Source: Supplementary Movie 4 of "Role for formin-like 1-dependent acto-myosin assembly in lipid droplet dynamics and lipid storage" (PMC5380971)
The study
The authors ask whether actin and actin-binding proteins, including the motor protein non-muscle myosin IIa (NMIIa, gene MYH9), have a role in the behaviour of lipid droplets, the organelles in which cells store triacylglycerol. They work mainly in U2OS human osteosarcoma cells.

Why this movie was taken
It compares droplets in living cells with and without NMIIa. Left panel (siCtrl): cells treated with control siRNA. Right panel (siNMIIa): cells treated with siRNA against NMIIa. Both were given 200 µM oleic acid overnight to load droplets, and oleic acid was kept in the medium during filming. Imaging is label-free CARS microscopy tuned to the C-H vibration (2845 cm-1), so lipid-rich droplets appear bright on a dark background; there is no fluorescent marker and NMIIa itself is not seen. One image every 2 s for about 5 min (printed clock 0 to 298 s), played at 10 frames per second. Scale bar 2.5 µm.

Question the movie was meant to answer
How do neighbouring lipid droplets behave relative to one another over 5 min, and does this differ between control and NMIIa-depleted cells?

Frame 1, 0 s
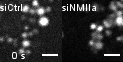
These U2OS cells are storing the oleic acid they were fed. The fatty acid is activated to acyl-CoA and esterified in the ER, and the resulting triacylglycerol is packed into droplets, each a neutral-lipid core under a phospholipid monolayer with its coat proteins. Droplets are known to grow by local lipid synthesis, by transfer of lipid through a contact between neighbours, or by outright fusion, which the monolayer and its proteins normally restrain. Motors carry droplets along microtubules, and actin with NMIIa, which pulls on actin filaments, could push, hold or press them together. Knocking down NMIIa tests whether that force matters for how neighbours meet, stay together or merge.

At the start both cells are well loaded, since the C-H signal picks out many lipid-rich bodies. The control cell holds a mixed population, from droplets of about half a micrometre to one of roughly 1.5 µm lying just beside another large one. The NMIIa-depleted cell has droplets crowded into clusters, including two similar-sized ones side by side. Dim droplets may simply lie out of the focal plane, and apparent contact may be overlap within the optical resolution. One field per condition and a single time point cannot yet show a difference in behaviour.

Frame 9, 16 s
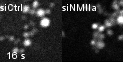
Droplets in the control cell are being moved as small groups, not just jittering alone. The pair below the isolated bright droplet travels about 1 µm away from it, mostly in the first 10 s, then nearly stops, while the two keep their spacing. That is slower than a typical uninterrupted microtubule-motor run (often several tenths of a µm/s), so brief motor pulls, a tug on an organelle both touch, or local cytoplasmic flow are all possible. Shared motion suggests a tether or shared surroundings, not necessarily a membrane contact. The largest droplet and its big neighbour hold their separation.

In the NMIIa-depleted cell, the similar-sized pair and the cluster below it shift together by about 0.25 µm with their arrangement almost intact, which could be cell movement or stage drift. Faint droplets appear above them, probably entering focus.

No pair visibly fuses or shows size transfer in either cell, as expected if monolayers resist merging. Sixteen seconds cannot reveal an NMIIa effect.

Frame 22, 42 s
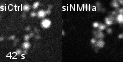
Neighbouring droplets in the control cell stay together while the group rearranges, so their association seems flexible rather than rigid. The bright droplet and its small neighbour are carried a few tenths of a µm farther from the largest droplet; the line joining them tilts by about 24 s and then swings back, with almost unchanged spacing. The faint chain beside them stretches and bends, then resolves into separate dim bodies, probably several small droplets changing position and focus rather than one droplet dividing. Short motor pulls or cytoskeletal jostling against a loose tether could do this. The largest droplet and its big neighbour also keep their distance.

The NMIIa-depleted cluster again shifts as a whole by about 0.2 µm, which favours cell movement or drift over transport of single droplets. The right member of the similar-sized pair dims between 38 and 42 s while the droplet on its other side, toward the largest body, brightens. That is what a lipid hand-over might look like, but the two may equally be trading places in focus as the row tilts, and one snapshot cannot separate these. No fusion is visible, and no clear difference between conditions has emerged.

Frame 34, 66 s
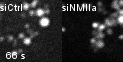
Control droplets continue to rearrange without losing their neighbours. The small droplet drifts sideways around the bright one, which stays almost still until about 62 s and then jumps roughly 0.7 µm within 4 s, toward the faint chain. The line joining the two swings by about 50° while their spacing hardly changes, strengthening the case for a flexible link, although shared surroundings remain possible. At about 0.2 µm/s, the jump would suit a brief motor pull or release of cytoskeletal tension; the faint chain, which reshapes beforehand and ends beside the droplet, may be mechanically connected to it. The largest droplet and its big neighbour shift together a few tenths of a µm in another direction, so drift alone cannot explain the jump.

In the NMIIa-depleted cell, the main cluster stays nearly in place. The right member of the similar-sized pair brightens again by 48 s just as the droplet nearer the largest body dims, undoing their earlier exchange of brightness within about 10 s. Lipid passed through a contact should not run straight back like this, so a small tilt moving one into focus and the other out is likelier. No fusion is evident in either cell.

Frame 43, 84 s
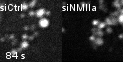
The control droplets turn around one another again, as a flexibly linked pair would. By about 72 s the bright droplet has moved some 0.7 µm away from the faint chain and its small neighbour has crossed toward it, so the line joining them swings by about 45° with almost no change in spacing. They then hold this arrangement. A dim body farther out stretches into a strand reaching the bright droplet, while the faint chain now meets the small one. Probably these are small droplets held in a line, perhaps along a shared microtubule or through contacts, though focus and overlap could produce similar strands. The largest droplet's big neighbour broadens without the largest shrinking, so overlap is likelier than lipid transfer.

In the NMIIa-depleted cell, the similar-sized pair and the cluster below it slide together by about 0.4 µm, while the largest body and the droplets beyond it shift less than 0.2 µm. Stage drift alone therefore cannot explain the motion; local cytoplasmic movement probably contributes. Pair spacing is kept, and neither cell shows clear fusion.

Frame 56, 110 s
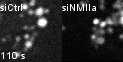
One control droplet appears to be hauled toward its neighbours in a short burst. The dim droplet beside the bright-and-small pair hardly moves until about 106 s, then lies roughly 1 µm closer to the pair by 110 s. About 0.25 µm/s in one direction suits a microtubule motor better than random jitter, although a focus exchange with the faint body nearby could mimic part of it. The strand at the bright droplet shortens into a small body beside it by 106 s, losing its link to the outer droplet. It was therefore probably at least partly a mobile small droplet, and the chain is not permanently joined. The bright pair keeps its spacing, while the largest droplet and its big neighbour separate slightly without merging, so the overlap was not fusion.

The NMIIa-depleted pair and cluster drift together by about 0.2 µm, still in formation. Control neighbours thus rearrange more so far, but one field cannot attribute this to NMIIa.

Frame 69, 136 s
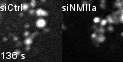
A dim control droplet leaves its neighbour and makes a run through the cytoplasm. It starts beside a similar droplet midway between the largest droplet and the bright-and-small pair. From about 114 to 120 s it covers roughly 2.3 µm, passing under the largest droplet, then stays beyond it while its former neighbour remains put. About 0.4 µm/s on average, with intermediate positions at 116 and 118 s, suits a microtubule motor, although the last step is long enough that a second dim droplet coming into focus cannot be excluded. Neighbours can therefore separate, so any tether is breakable or was absent here.

The bright-and-small pair moves together by about 0.4 µm with its spacing kept. The outer dim droplet hauled in earlier goes on another half micrometre to reach the bright droplet's side at 112 s, then slips back about 1 µm by 118 s, so that approach made no lasting association. By 136 s the largest droplet's big neighbour and the small droplet beside it close into one elongated body. Two lobes remain, favouring contact or overlap over completed fusion.

The NMIIa-depleted pair and cluster again drift in formation, by about 0.2 µm.

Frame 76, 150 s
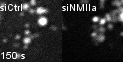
The control droplet that ran beneath the largest one now shuttles, so its earlier stop was only a pause. From 138 s it moves about 1.5 µm farther out by 142 s, slips back about 1 µm by 148 s, and is out again by 0.8 µm at 150 s. These legs run at a few tenths of a µm/s. Such reversals fit opposing microtubule motors, probably kinesin and dynein, though tethered recoil could also produce them.

The faint strand on the bright droplet straightens by 144 s, gives way by 146 s to a separate dim body across a gap, then bridges it again at a shallower angle by 150 s. This looks like small mobile droplets touching and parting, or shifting focus, rather than a lasting bridge. The bright-and-small pair again keeps its spacing of about 1.3 µm. The largest droplet's big neighbour and its companion still show two lobes of shifting brightness, which argues against completed fusion.

The NMIIa-depleted pair moves about 0.2 µm in formation with most of its cluster. Control droplets remain the more mobile in these two fields.

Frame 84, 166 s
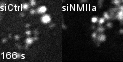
The control cell's largest droplet and its big neighbour start to move after a quiet spell, and still do not merge. The largest barely shifts until about 160 s, then moves roughly 0.5 µm, much of it in the last 2 s. Its neighbour moves less, so the line joining them tilts while their spacing hardly changes. The neighbour and its small companion look like one rounded body at 158 s, but a dim shoulder reappears by 164 s, which favours overlap over completed fusion.

The shuttling droplet slips back about 0.6 µm to sit beside the largest by 164 s and stays close when that one moves, perhaps held there or simply carried along. The faint strand swings, then resolves into two dim bodies, supporting small droplets in a line rather than a continuous tube. The bright droplet jumps about 0.4 µm after 164 s while the dim droplet beside it does not follow, which argues against drift and for local force.

In the NMIIa-depleted cell, the similar-sized pair and the droplet above it shift and pivot slightly with spacing kept. Their movement is smaller, but they are not frozen.

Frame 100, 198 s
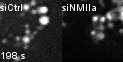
Small control droplets gather and then string out between two larger neighbours, showing how quickly these associations form and dissolve. The two dim bodies beside the bright-and-small pair keep apart until about 182 s, draw closer by 188 s, and at 192 s a single compact bright body lies near their place, lasting about 4 s. By 198 s it has given way to a dim beaded strand reaching from the bright droplet almost to the largest. Stacking or a pass through focus is likelier than fusion, which would not readily undo itself; CARS amplitude, not intensity, scales with the amount of lipid (PMC4920167), so two stacked droplets should outshine their sum. The shuttling droplet, still moving around the largest, may supply the strand's far end. A shared microtubule could align them, but a lipid bridge is unproven.

The bright pair keeps its spacing. The largest droplet slips back about 0.4 µm by 174 s, nearly undoing its jump, as recoil against an elastic attachment or an opposing pull would. Its big neighbour shows its companion's lobe in changing directions, favouring overlap.

In the NMIIa-depleted cell, the similar-sized pair stays together while the droplet above it brightens and moves about 0.5 µm sideways. The lower cluster shifts another way, so this cell is also rearranging, more modestly.

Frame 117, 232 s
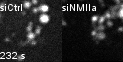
The control cell's bright droplet is drawn about 0.8 µm toward the largest droplet by 210 s, most of it in one 2-s step, then jostles in place. The largest droplet and its big neighbour shift only about 0.3 µm, with their spacing kept, so drift cannot explain this and local force is likely. At about 0.35 µm/s the step suits a motor pull. The outer dim droplet makes a similar step at the same moment, so the two share either a link or a moving patch of cytoplasm.

The small neighbour hardly follows; the bright droplet slides past beneath it, yet their spacing stays near 1.25 µm, again as a flexible link would allow. By 218 s the outer dim droplet lies under the bright one beside another small body. At 220 s a single compact, bright body replaces them, and by 222 to 224 s it has stretched and resolved into a dim body and a fainter one. Overlap along the line of sight or a pass through focus explains this better than fusion.

The beaded strand breaks, re-forms, then shortens into a brighter body by 232 s, so it was no stable bridge.

In the NMIIa-depleted cell, the pair stays together while its right member elongates toward the dimming droplet above. The lower cluster barely rearranges.

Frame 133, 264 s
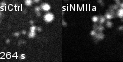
The control cell's bright droplet keeps its long-standing small neighbour while its looser companions come and go. The small neighbour stays on the same flank, about 1.0 to 1.3 µm away, then brightens abruptly at 260 s and by 264 s lies about 0.95 µm off, almost touching. Two lobes remain, so this is contact or overlap rather than completed fusion; sudden brightening without added bulk suits a move into focus. Meanwhile two small bodies from beneath the bright droplet, probably including the outer droplet gathered in earlier, shift to its far side by 254 s. After 258 s they spread outward, the outer one by about 1 µm in 6 s, a pace that suits a motor pull, so these links are loose or breakable.

The largest droplet jumps about 0.4 µm between 242 and 248 s. Its big neighbour lags, so the pair tilts with its spacing kept. The beaded strand reaches the largest droplet again at 254 s and is gone by 258 s, confirming a transient alignment.

In the NMIIa-depleted cell, the pair and cluster barely rearrange. The pair's right member rounds up and dims as the droplet above brightens, so their earlier joining was probably overlap; the brightness changes could reflect focus.

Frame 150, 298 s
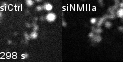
The control cell's bright droplet and its small neighbour draw apart again after touching, supporting contact or overlap over fusion. Two lobes stand clear, about 1.3 µm apart, by 268 to 274 s and approach to about 1.05 µm by 280 s; at 286 s the small one abruptly dims, probably leaving focus, but it is still beside its partner at 298 s. The two small bodies that had spread outward seem to swing back about 1 µm by 270 s, reach the bright droplet by 292 s, then loosen. The beaded alignment toward the largest droplet re-forms, and that droplet and its big neighbour shift about 0.35 µm together.

In the NMIIa-depleted cell, the pair and cluster again drift in formation, about 0.4 µm. The pair's right member and the droplet above merge into one dim strand by 292 s; neither brightens as they join, so overlap or loss of focus explains it better than lipid passing between them.

Over 5 min, small control droplets repeatedly meet and part, yet the bright droplet keeps its small neighbour and the largest keeps its big one; depleted neighbours mostly stay together. NMIIa may help contacts separate, but crowding could also explain this.

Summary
U2OS cells store oleic acid as triacylglycerol in droplets whose neighbours can be moved, held together or merged. In the control cell, small and medium droplets were repeatedly pulled about. One jumped about 0.7 µm by 66 s, and a dim one ran about 2.3 µm past the largest droplet at 114–120 s, then shuttled back and forth, probably on microtubule motors. The bright droplet and its small neighbour pivoted around each other at about 1.3 µm until 206 s and, though they closed to about 0.95 µm at 264 s, were probably still paired at 298 s. Dim droplets around them gathered, lined up and dispersed several times. The largest droplet and its big neighbour also stayed about 1.6 µm apart, centre to centre, throughout.

In the NMIIa-depleted cell, the whole group drifted by more than 1 µm, largely in formation. Its similar-sized pair kept about 1.1 µm spacing to at least 198 s, before the right member became indistinct within a strand by 298 s. I saw no convincing fusion in either cell; apparent joins either came apart or remained explicable by overlap. In the same study's movie of fusing droplets, two become one larger round body within one 2-s frame and stay so; nothing here does that.

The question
The movie answers this partly. Dim control neighbours met, rearranged and parted: the 66, 136, 198 and 298 s frames show changing companions around the bright droplet. NMIIa-depleted neighbours mostly stayed together: the lower cluster has a similar, slightly tighter arrangement at 298 s than at 0 s, and the similar-sized pair shifted relative to one another about half as much as the control's large pair (roughly 0.13 against 0.24 µm over 20 s). This fits a role for NMIIa in separating droplets, and the caption of a companion movie of labelled NMIIa describes it gathering briefly where droplets part. However, two prominent control pairs never parted, so contact lifetime does not cleanly divide these two fields, and the depleted cluster started more crowded. One field per condition, no visible NMIIa and uncertain depth leave the cause unproven. Contact lifetimes are needed from many cells, matched for droplet density and size, with siRNA-resistant rescue.

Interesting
First, dim control droplets line up between the bright and largest droplets, at about 198 s, 254 s and again by 298 s. They may share a microtubule or ER track. The recurrence is fairly certain, the track a guess; label microtubules and ER, then add nocodazole.

Second, two control pairs, the largest with its big neighbour and the bright droplet with its small one, shift and pivot (the second by some 70°) yet hold together, while dim droplets come and go around them. They might be tethered through a flexible link or simply confined by shared surroundings. The persistence is clear, the cause unknown; track pairs by size and pull one with optical tweezers.

Third, brightness changes mimic lipid exchange. The right member of the depleted pair dimmed as its other neighbour brightened at 38–42 s, but this reversed within about 10 s, and compact bright bodies appeared in the control at 192 and 220 s only to resolve again. Focus and stacking are the likelier causes, and I have low confidence in any transfer, including in the dim strand at 292–298 s. Fast three-dimensional CARS with volume measurement, plus photobleaching of a fluorescent fatty acid in one droplet, would distinguish these.

